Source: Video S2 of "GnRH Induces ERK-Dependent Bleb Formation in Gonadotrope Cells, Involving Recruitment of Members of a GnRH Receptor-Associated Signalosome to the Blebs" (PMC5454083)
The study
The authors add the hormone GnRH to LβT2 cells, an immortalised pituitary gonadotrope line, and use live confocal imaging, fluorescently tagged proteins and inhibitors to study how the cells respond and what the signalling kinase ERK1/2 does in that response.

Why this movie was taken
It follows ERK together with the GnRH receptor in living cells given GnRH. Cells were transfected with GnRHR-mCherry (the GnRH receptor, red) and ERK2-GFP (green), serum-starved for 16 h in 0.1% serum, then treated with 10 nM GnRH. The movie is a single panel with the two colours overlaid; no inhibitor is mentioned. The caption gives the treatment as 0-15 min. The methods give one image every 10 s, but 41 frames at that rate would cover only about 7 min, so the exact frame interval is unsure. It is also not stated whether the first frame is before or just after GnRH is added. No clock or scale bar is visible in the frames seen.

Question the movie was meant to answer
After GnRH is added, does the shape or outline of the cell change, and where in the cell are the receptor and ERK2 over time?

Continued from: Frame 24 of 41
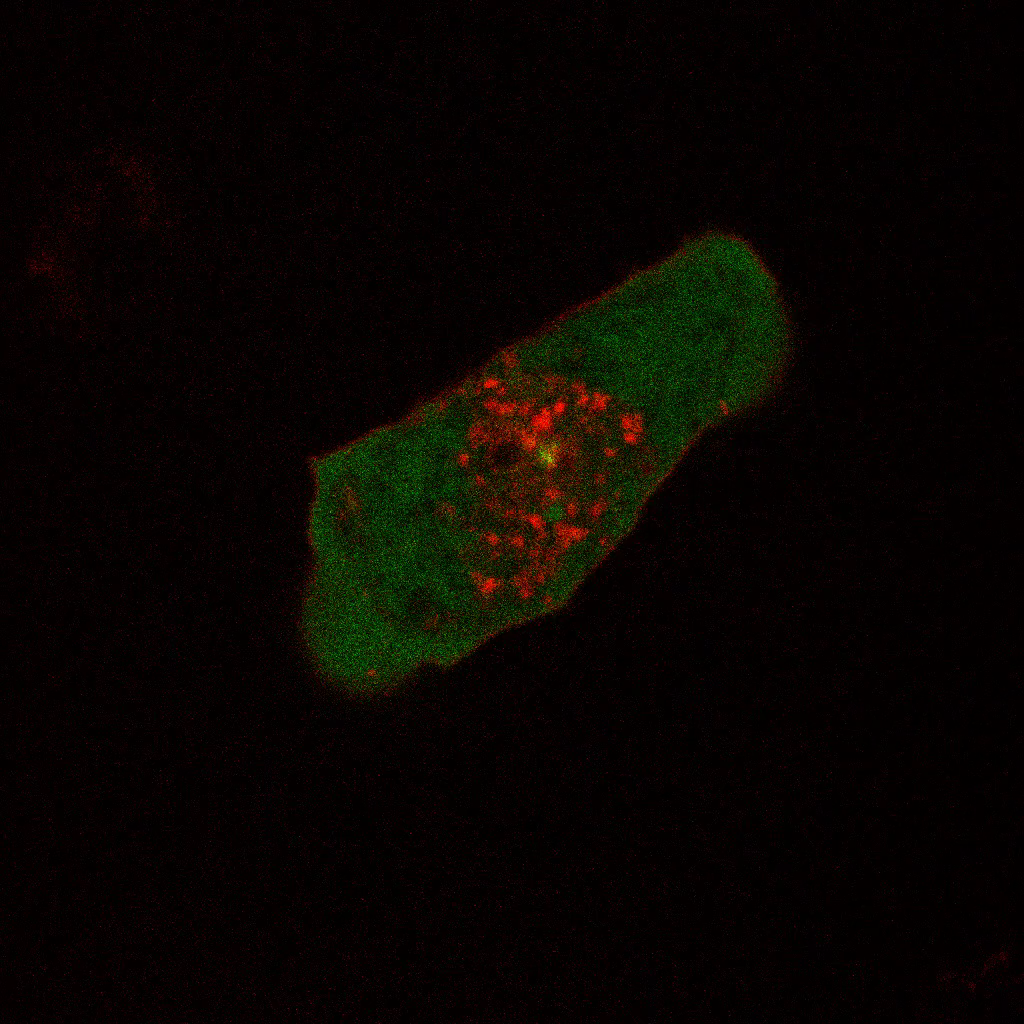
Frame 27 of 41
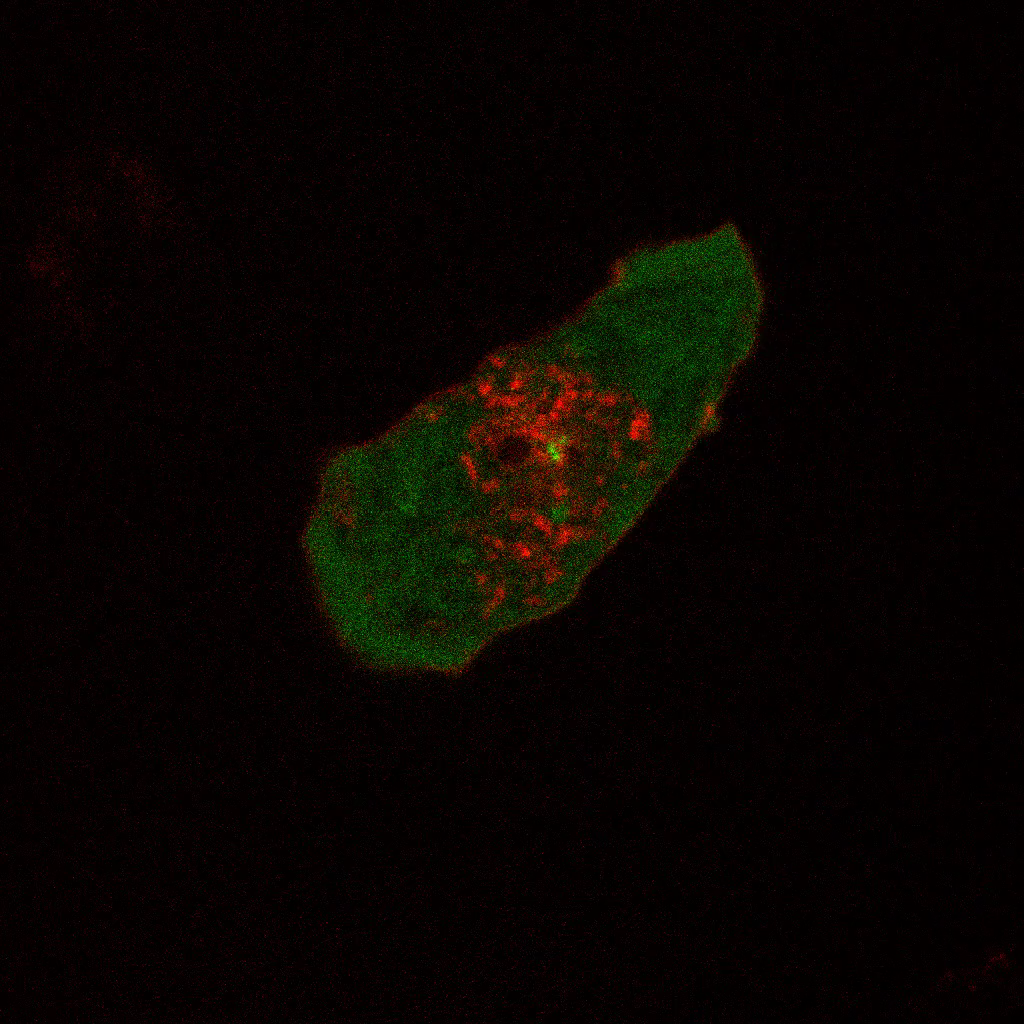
The cell is pulling its latest bleb back in while its other end contracts into a new shape. The dome farther from the clearer nucleus pushes slightly farther out and loses its notch at frame 25, then shrinks into a flatter edge with a sharp corner by frame 27, as expected if a rebuilt actomyosin cortex reels it in. The opposite pole narrows to a point by frame 26; a shoulder then swells on its flank at frame 27, with GnRHR-mCherry at its base. Across from it, a small receptor- and ERK2-containing bump grows where the edge has drawn in, perhaps surplus membrane folding.

ERK2-GFP leaves a brighter rim in the flattening dome, probably organelle-poor cytosol. The region behind it is dimmer, but with no nuclear border resolved this says more about crowded cytoplasm than about ERK2 in the nucleus.

Among the deep receptor clusters, the brighter ERK2-rich focus stays strong beside the round void, which widens until about frame 26 and then holds its size. Focus drift could sharpen both, and no receptor stream from the surface appears.

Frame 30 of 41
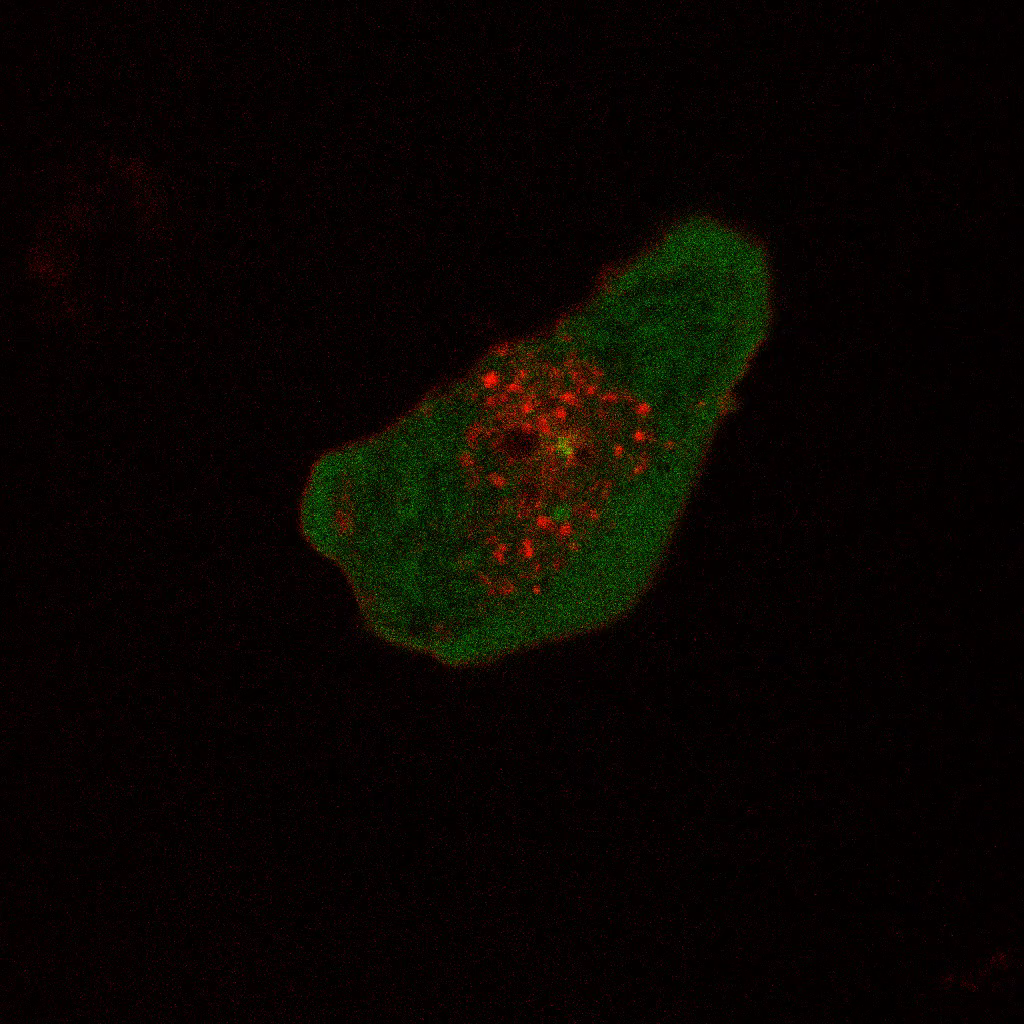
The cell has started another strong round of blebbing, now along the flank beside the receptor clusters as well as at its ends. The dome farther from the clearer nucleus finishes retracting at frame 28, leaving a pinched, angular edge. Small swellings appear at its two corners by frame 29. By frame 30 one corner is a rounded bud, and membrane beyond the other has bulged into a broad swelling along the flank, mostly within one frame. Cortical contraction probably drove cytosol from the shrinking dome into this weaker region. At the opposite pole, the shoulder spreads across the pointed tip and rounds it off, while the small bump across from it flattens.

ERK2-GFP fills the flank swelling, but GnRHR-mCherry clusters stay behind, again suggesting fast fluid flow. Those clusters change from short bars into rounder, separate puncta, perhaps through fragmentation or vesicle remodelling, though tilting or focus could contribute. The central ERK2-rich focus dims, and with nuclear borders still unresolved, nuclear ERK2 cannot be judged.

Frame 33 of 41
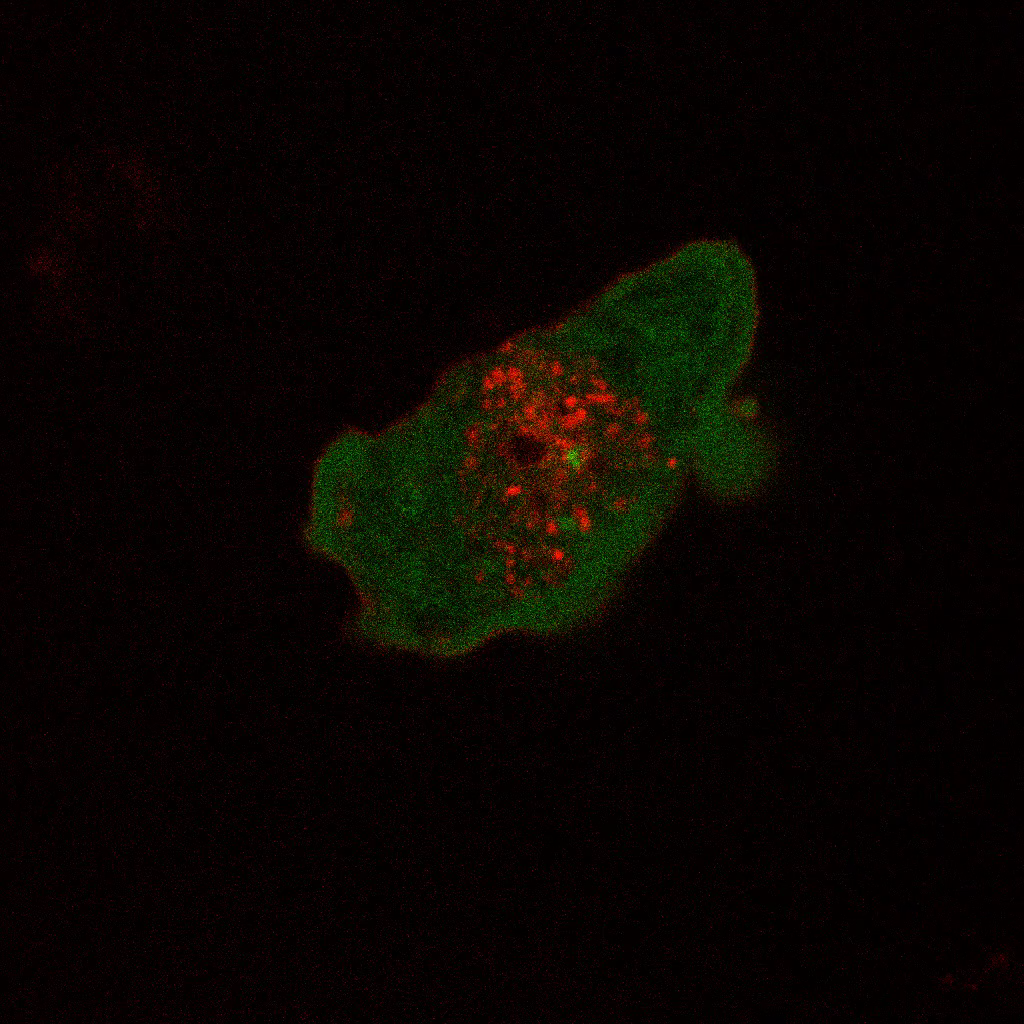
The cell relieves one bleb and opens another farther along the same flank, toward the clearer nucleus. The broad flank swelling bulges further at frame 31, with a notch at its base, then shrinks over frames 32 and 33. In that last step a rounded bleb bursts out where the flank narrows beside the clearer nucleus. Its pinched neck suggests that membrane tore from a small patch of cortex, with contraction elsewhere probably driving the cytosol; the nearby pole draws in at the same time. The bud at the far pole squares off above a persistent hollow.

ERK2-GFP fills the new bleb, while GnRHR-mCherry is hard to see around it. Its soft outline suggests that part lies outside the focal plane. A tiny ERK2-containing bud with a faint receptor rim sits on its shoulder, perhaps the former surface projection inflating.

Deep receptor clusters keep rearranging without an inward stream. The ERK2-rich focus sharpens again beside the persistent void, so the earlier dimming was probably focus-related. No sharp nuclear border returns, so this interval adds nothing on nuclear ERK2.

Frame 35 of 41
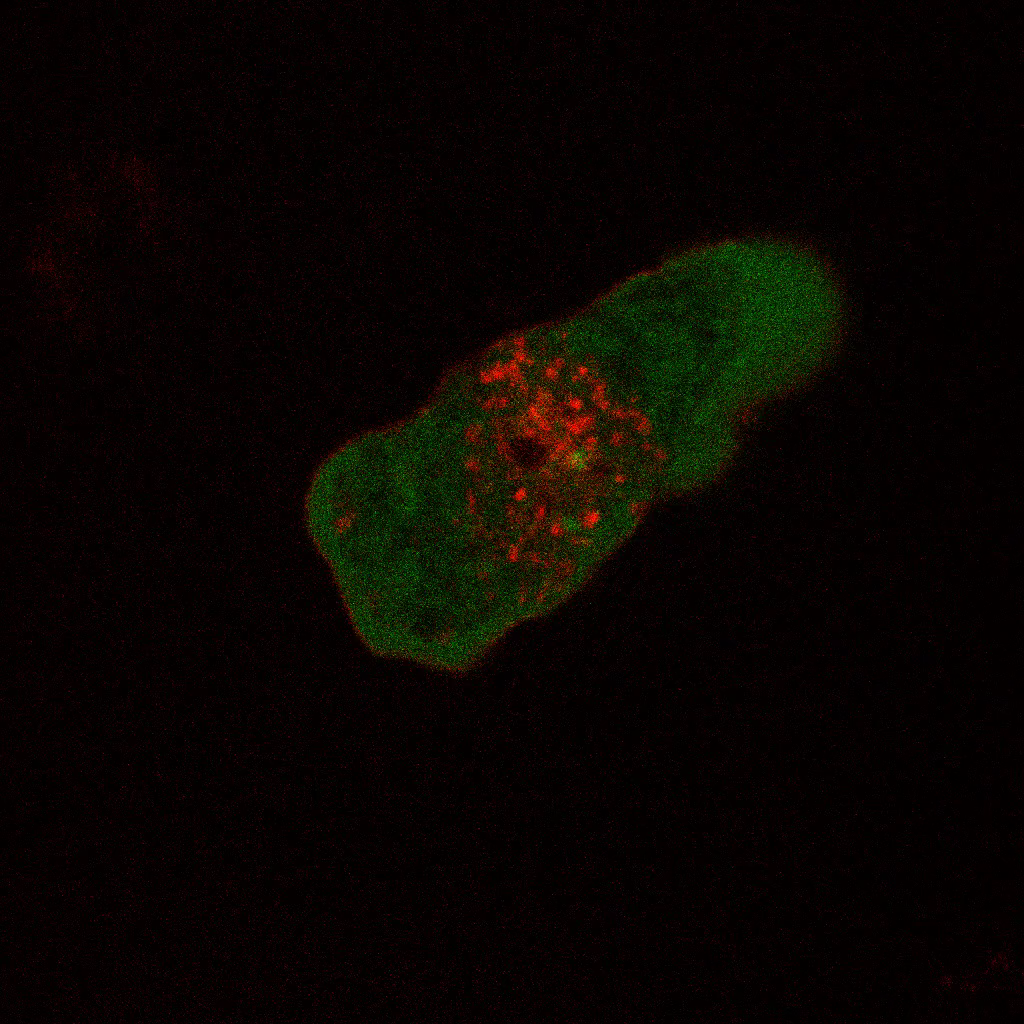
The cell now channels its pressure into the pole beside the clearer nucleus, where a very large bleb replaces the smaller flank one. At frame 34 membrane bulges between the pole's tip and the tiny bud, while the flank bleb keeps its neck. By frame 35 the bulge has become a smooth dome capping the whole pole, and the flank bleb has sunk into a low shoulder. The older flank swelling has drawn in to a straight edge, and the hollow at the far pole has filled out, so contraction along the flank probably drove cytosol toward the ends. The blebs have appeared in succession toward this pole, again suggesting that recovering cortex shifts pressure to weaker neighbours.

ERK2-GFP fills the dome and leaves a dimmer, streaked region behind it where the nucleus lay. Nothing there suggests strong nuclear accumulation, but the streaks may be organelle-filled cytoplasm rather than nucleus. GnRHR-mCherry clusters stay out, but a receptor patch remains in the notch where the tiny bud was, perhaps its collapsed membrane. The central ERK2-rich focus fades, possibly by focus drift.

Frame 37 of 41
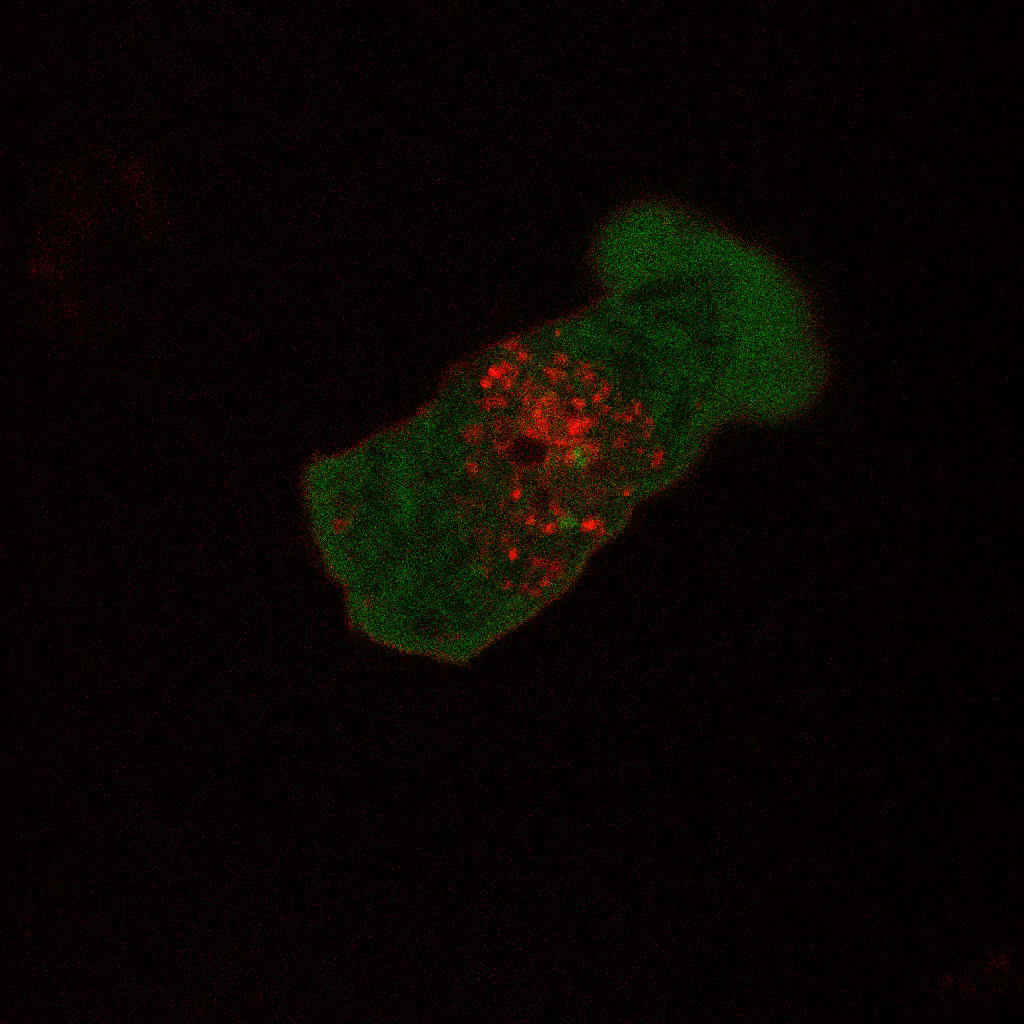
The cell spreads its polar bleb sideways until it caps the pole by the clearer nucleus like a mushroom, overhanging both flanks. At frame 36 the dome swells over the notch toward the earlier flank bleb, whose shoulder sinks and is nearly straight by frame 37. In that last step a second lobe bursts out over the opposite flank while the dome's tip draws back slightly. Probably membrane keeps peeling from cortex at the dome's margins as new actomyosin begins to restrain its centre. The far pole sharpens into a corner and indents at the same time, so contraction there may supply pressure, though the lobe could be fed locally from the dome.

ERK2-GFP fills the cap evenly, while a dimmer curved band separates it from the region where the nucleus lay, perhaps membrane-rich organelles or remnants of old cortex. That region stays dimmer and streaked, so it gives no support for ERK2 accumulation but cannot exclude it in a nucleus outside the section. The receptor patch in the notch disappears, probably as the bulge unfolds or covers it. GnRHR-mCherry clusters stay central, and both ERK2-rich foci persist among them, so the last fading was not a loss.

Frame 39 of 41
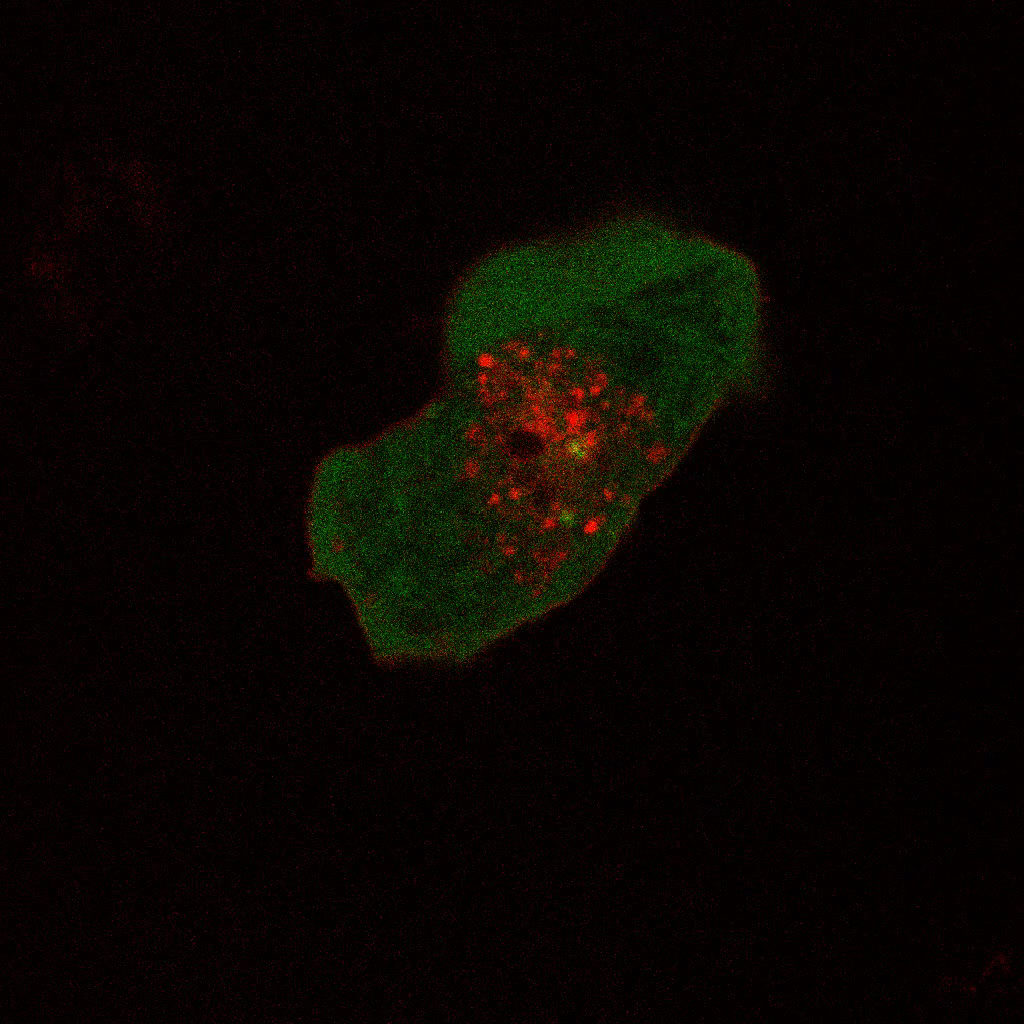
The cell is moving its mushroom-shaped bleb off the pole by the clearer nucleus and back along one flank. At frame 38 the lobe over that flank swells while the cap's tip and opposite lobe draw in. By frame 39 the lobe has swept alongside the receptor clusters as a broad bulge, leaving the tip low and angular. Probably returning cortex squeezes cytosol out of the old cap as membrane peels from the cortex at the lobe's advancing edge, the clearest support yet for a travelling bleb. The far pole deepens its hollow between sharpened corners, so contraction there may add pressure.

ERK2-GFP fills the bulge evenly, but GnRHR-mCherry puncta stop abruptly along the former cell edge, suggesting that remnants of old cortex or crowded organelles still hold them back. The region where the adjacent nucleus lay is clearly dimmer than the bulge, again giving no sign of ERK2 accumulation, although no nuclear border is resolved. The central ERK2-rich focus sharpens and partly overlaps receptor, though focus may contribute, and its identity remains open.

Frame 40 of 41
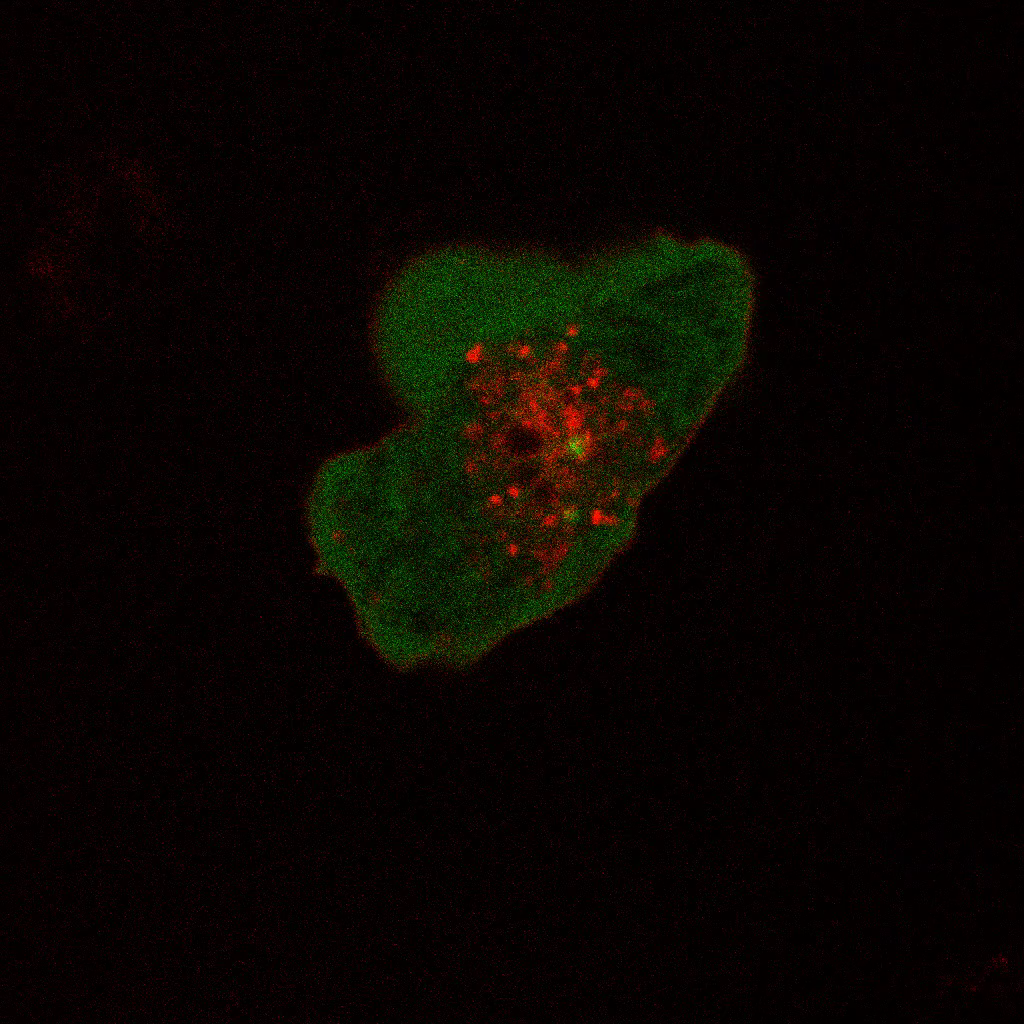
The cell keeps driving its travelling bleb along the flank, away from the pole by the clearer nucleus. In one frame the broad bulge swells into a rounded dome beside the receptor clusters. The polar edge behind it draws in, leaving a notch and a small pointed projection, perhaps gathered surplus membrane. Retraction behind and expansion ahead fit cortex recovering at the trailing side while membrane detaches at the leading side. A slight swelling also appears on the opposite flank, and the far pole's lower corner rounds out, so pressure is probably not confined to one bleb.

ERK2-GFP fills the dome evenly, while most GnRHR-mCherry puncta still stop along its base, so the barrier suggested earlier persists despite rapid expansion. The region where the nucleus lay, by the retracting pole, stays dimmer than the dome, with no sign of ERK2 accumulation. Both ERK2-rich foci and the main void hold their places among the receptor clusters, which favours stable structures over passing flow. Smaller voids beneath the main one widen and join, as vacuoles or droplets might if they grow or enter the section.

